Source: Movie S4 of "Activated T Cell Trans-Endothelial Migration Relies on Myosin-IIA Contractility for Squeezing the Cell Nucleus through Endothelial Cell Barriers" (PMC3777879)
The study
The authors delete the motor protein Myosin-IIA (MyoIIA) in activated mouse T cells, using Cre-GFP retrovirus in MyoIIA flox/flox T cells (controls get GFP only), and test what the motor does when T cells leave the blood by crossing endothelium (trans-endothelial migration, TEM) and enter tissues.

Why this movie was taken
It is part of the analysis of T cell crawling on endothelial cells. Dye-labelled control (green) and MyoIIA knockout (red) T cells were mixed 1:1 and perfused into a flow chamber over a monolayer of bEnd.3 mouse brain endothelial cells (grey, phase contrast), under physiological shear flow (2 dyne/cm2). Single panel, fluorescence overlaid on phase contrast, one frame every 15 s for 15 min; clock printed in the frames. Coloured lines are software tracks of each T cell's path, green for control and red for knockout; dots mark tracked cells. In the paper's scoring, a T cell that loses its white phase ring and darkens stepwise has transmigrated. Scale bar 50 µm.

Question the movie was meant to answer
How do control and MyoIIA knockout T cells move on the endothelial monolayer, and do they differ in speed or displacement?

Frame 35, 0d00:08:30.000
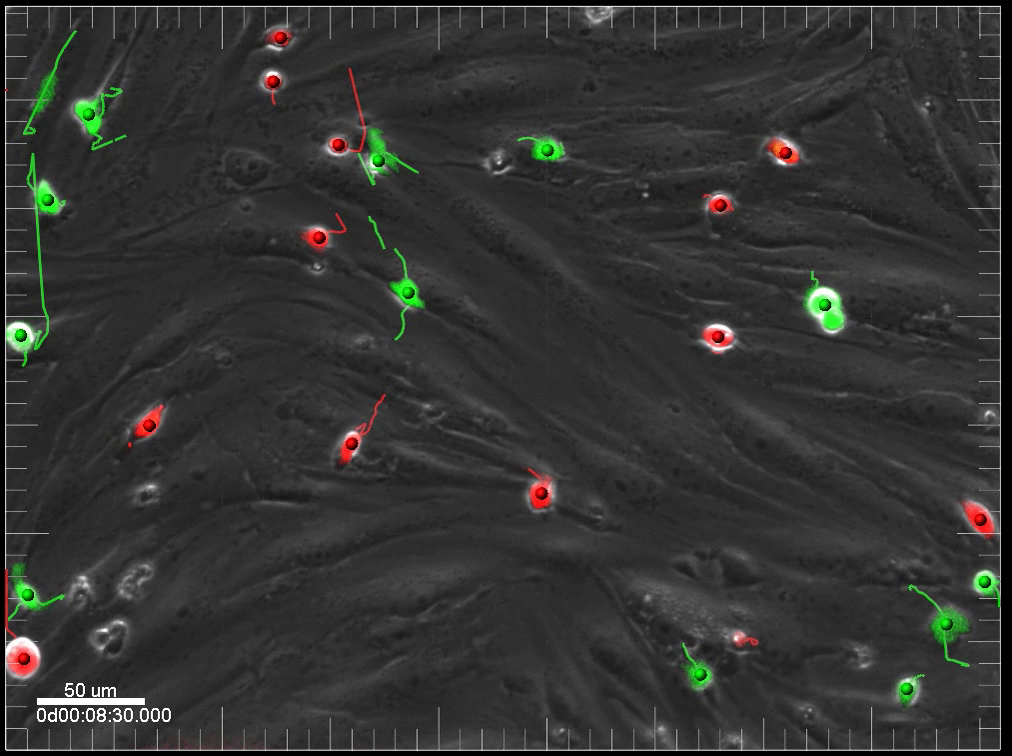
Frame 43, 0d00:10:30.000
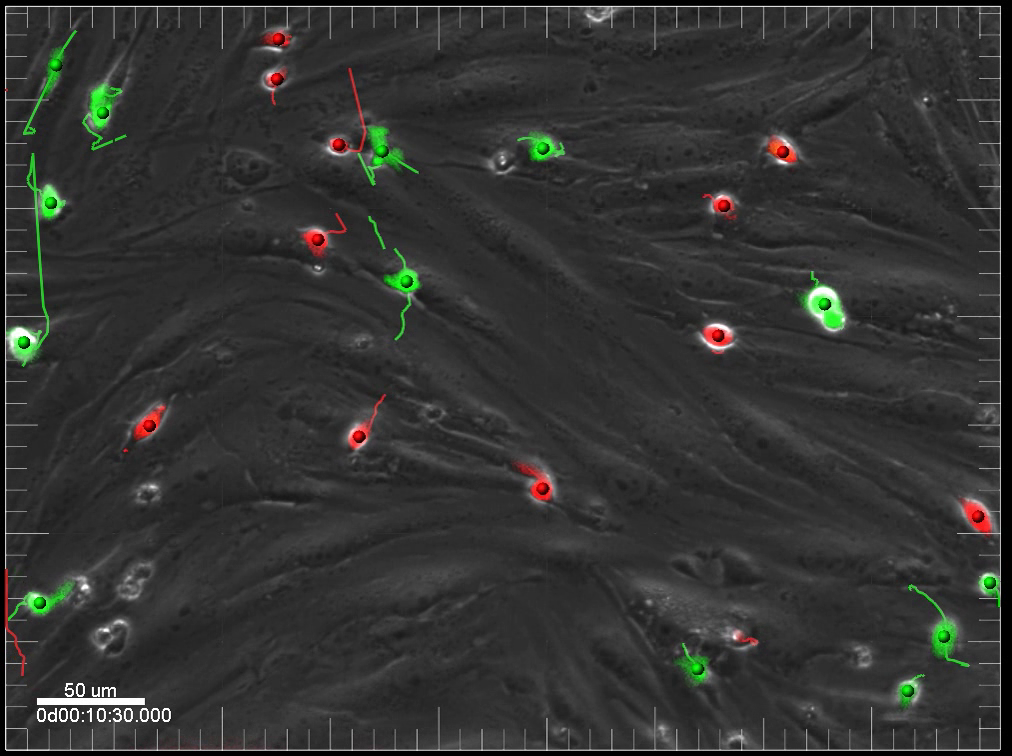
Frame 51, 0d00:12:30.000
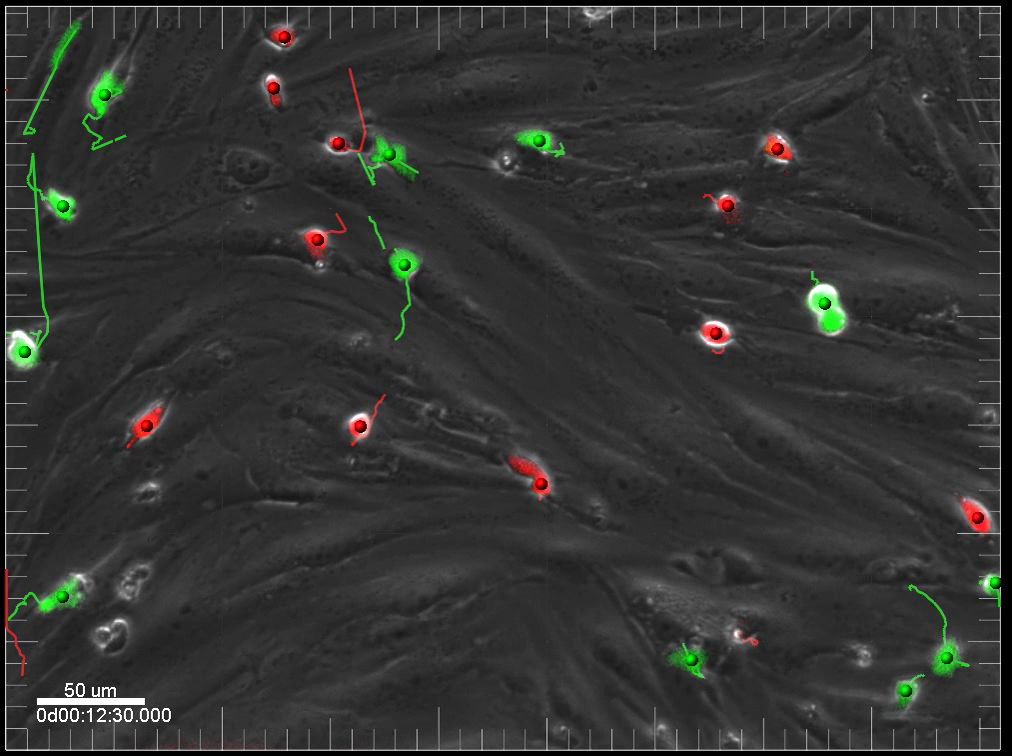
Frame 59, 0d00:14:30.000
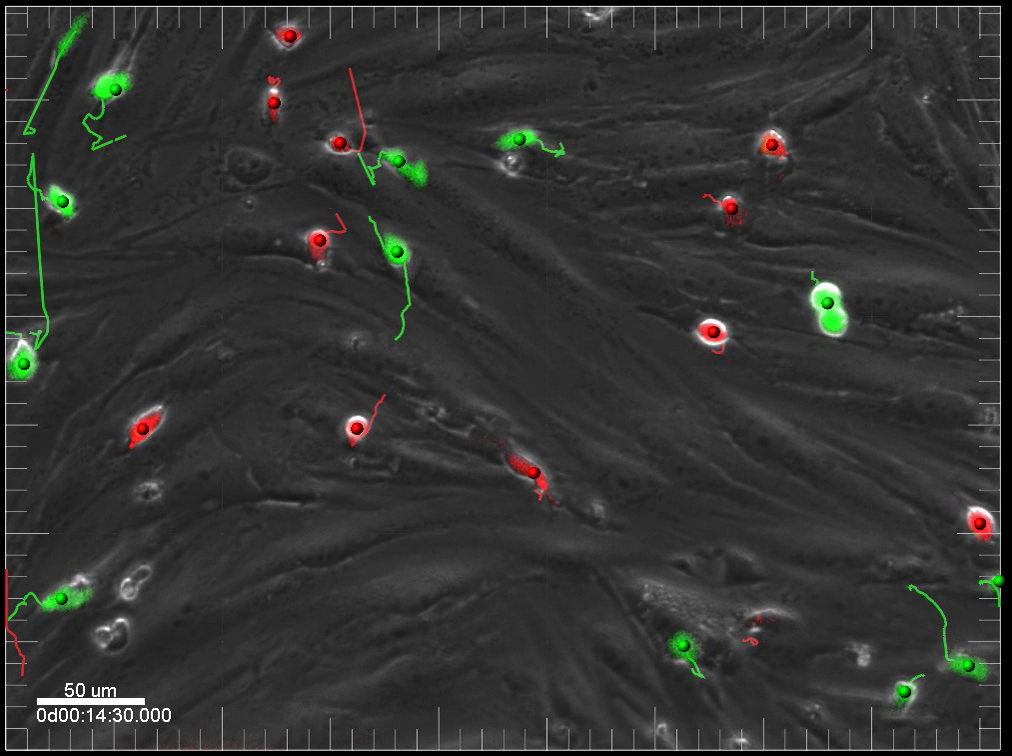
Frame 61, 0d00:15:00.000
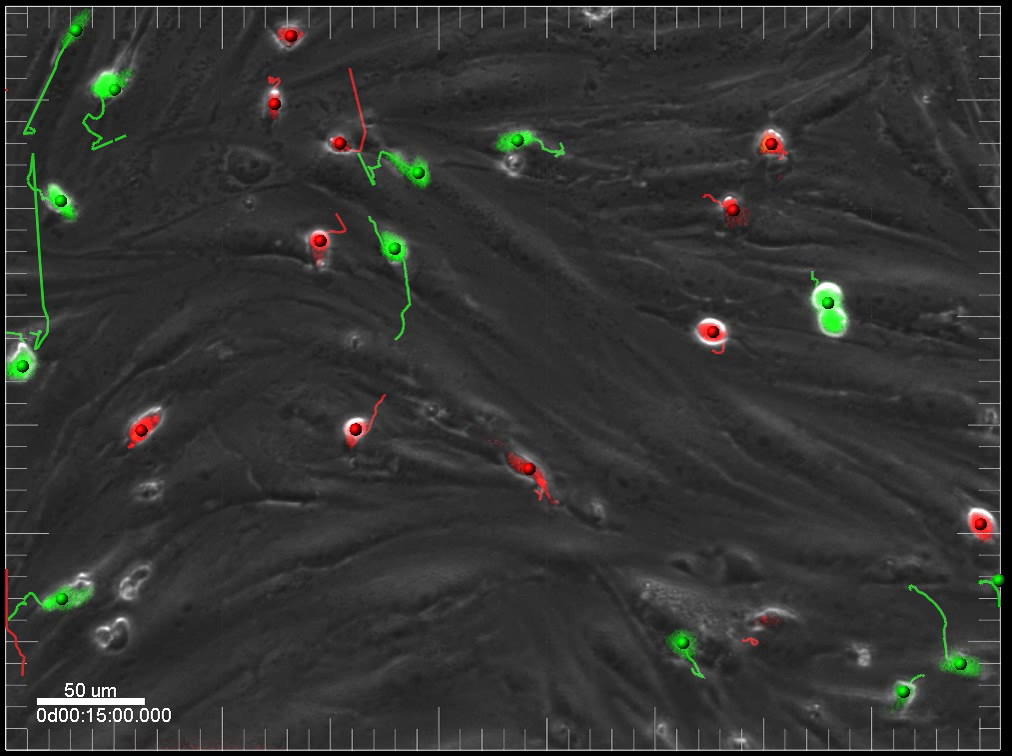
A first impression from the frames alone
A knockout empties into a lobe whose front has stalled, leaving a bright stalk, a thin tail and perhaps a very faint forward extension. From about 9:45 a dim lobe grows while the bright body stays put. By 14:30 the body has narrowed to a stalk with a downstream tail, yet the lobe hardly advances. Transfer of contents is therefore separated from travel. In the last frames a very faint dotted signal also seems to lie ahead of the lobe, possibly a thin probing process or only noise. Known roles of Myosin-II in rear squeezing and uropod release make a held rear the leading inference. The transfer over several minutes also suggests another driving force, such as pulling by actin at the front or the residual motor.

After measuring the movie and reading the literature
Motor-less T cell slowly slides into its protrusion
In one T cell lacking myosin-IIA, a dim lobe grows upstream and the bright body follows over about five to six minutes; the lobe slows but a thin new process appears ahead of it, and a rear strand becomes visible only late.

What cannot be tested comes first. The movie has no z-stack, junction or nuclear label, and no rescue. Whether this cell lies under the endothelium, where its nucleus is, what drives the body forward, and whether missing myosin-IIA causes the slowness are all unproven.

What is seen, in one knockout: a dim lobe grows upstream from a bright, ringed body from about frame 37, and by frame 61 the body is a narrow stalk. The proposed separation of filling from travel is only partly right. The lobe filled mainly in frames 37-53 while its edge was moving, about 5 um between frames 44 and 54; the edge did slow, and was level for the last 1.75 min as the body lost signal. The body did not stay put: it moved about 7 um before frame 57. Saturation, thresholded display and the tracking ball prevent a dye balance.

The faint forward signal is real in this cell. It exceeded all 300 background boxes in each of 8 frames, phase darkened at that spot beforehand, and the published still shows it. The background boxes avoid cells, and phase had no random-zone null. The rear strand became visible only from frame 55, after its zone had been dark. That weakens a continuously held rear but does not exclude one below the display threshold; its count dips at frame 57 and phase there brightens.

The lobe-first sequence recurs in 2 of 2 S1 knockouts followed, both arrowed by the authors as having completed diapedesis. In the one measured the front advanced while the body followed; in the other an old protrusion was left as a tail. S3's knockout never completes. Controls also send a lobe first (3 of 3 picked), in roughly 3-4.5 min against 5-6 and 9 min for two knockouts. These times are by eye, unblinded and too few. One S1 control stays stuck with large protrusions.

The best reading, about 60%, is a slow completion of crossing of the kind the paper describes. Held rear and elongation on top of the endothelium remain live. The source reports protrusion with a lagging body and nucleus, argues against uropod retraction failure, shows multi-protrusion cells in Fig 5C and prints this cell in Fig 3A.

What remains as new is only a sequence in one cell: late thin processes at both ends. This is a modest, ordinary result. Unthresholded z-stacks with nuclear and junction labels over the last five minutes would decide it.

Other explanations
1) Held rear / failed uropod release (the reader's lead), ~20% as the main cause. For: a thin rear strand at the end; the source states that myosin-II-inhibited T cells form long uropods; a strand below display threshold may have been there all along; in the second S1 knockout an older protrusion persists as a tail while the body goes the other way. Against: the rear edge moved forward for minutes and the tail zone was dark at frames 53-54; the authors argue their elongated knockouts are not uropod-retraction defects.
2) Elongating on top of the endothelium without crossing, ~20%. For: lobe halo, bright tail phase. Against: ring loss, forward phase darkening, S1 matches.
3) Ordinary T cell behaviour, compatible with any of these. Two S4 controls take ~3 min (frames 22-34) and ~4 min; the S2 control takes ~3-4.5 min and shows a small tail at 4:15-5:45. This knockout took ~5-6 min and one S1 knockout ~9 min. All read by eye, unblinded, 2 knockouts vs 3 controls; no rate claim. One bright S1 control keeps large protrusions and never completes by frame 81, against a knockout-specific effect.
4) Display artefact: explains the fork, dotted texture and non-conserved dye; not the forward process, which Fig 3A also shows.
5) Front actin pulling or residual motor: untested. The source reports no or minimal protein on blot and one Myosin-II isoform in mouse T cells.

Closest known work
PMC3777879 (source, the only paper opened): protrusion first, body and nucleus late, multiple protrusions in knockouts, and this cell in Fig 3A. Left as new: only the time order in this one cell (slowing lobe edge, late processes at both ends).
Not opened, abstracts only, so leads and not tests: PMC4848558 (Rho-ROCK-myosin II in monocyte migration; tail retraction failure in RhoA/B-null macrophages), PMC3634075 (neutrophil contractility in transmigration), PMC6527389 (CD4 T cells crawl upstream on ICAM-1, which may make the upstream direction ordinary), PMC4136924 (myosin-IIA and LFA-1 affinity distribution in T cells). Soriano et al. is known here only through the source's citation.

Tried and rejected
Dye balance between body and lobe: rejected, displayed total not conserved and red saturated. Phase darkening inside the lobe: unusable under red. Forward signal as noise: rejected for this cell, with the null's limits stated. Fork as cell structure: track line. Bounding-box tip: replaced because of track line and drift. S1 kymograph: the scale-bar step failed, so positions stay in pixels. Literature: seven searches, no result describing this exact sequence, abstracts only. My first draft miscounted the searches and gave the held rear too little weight.

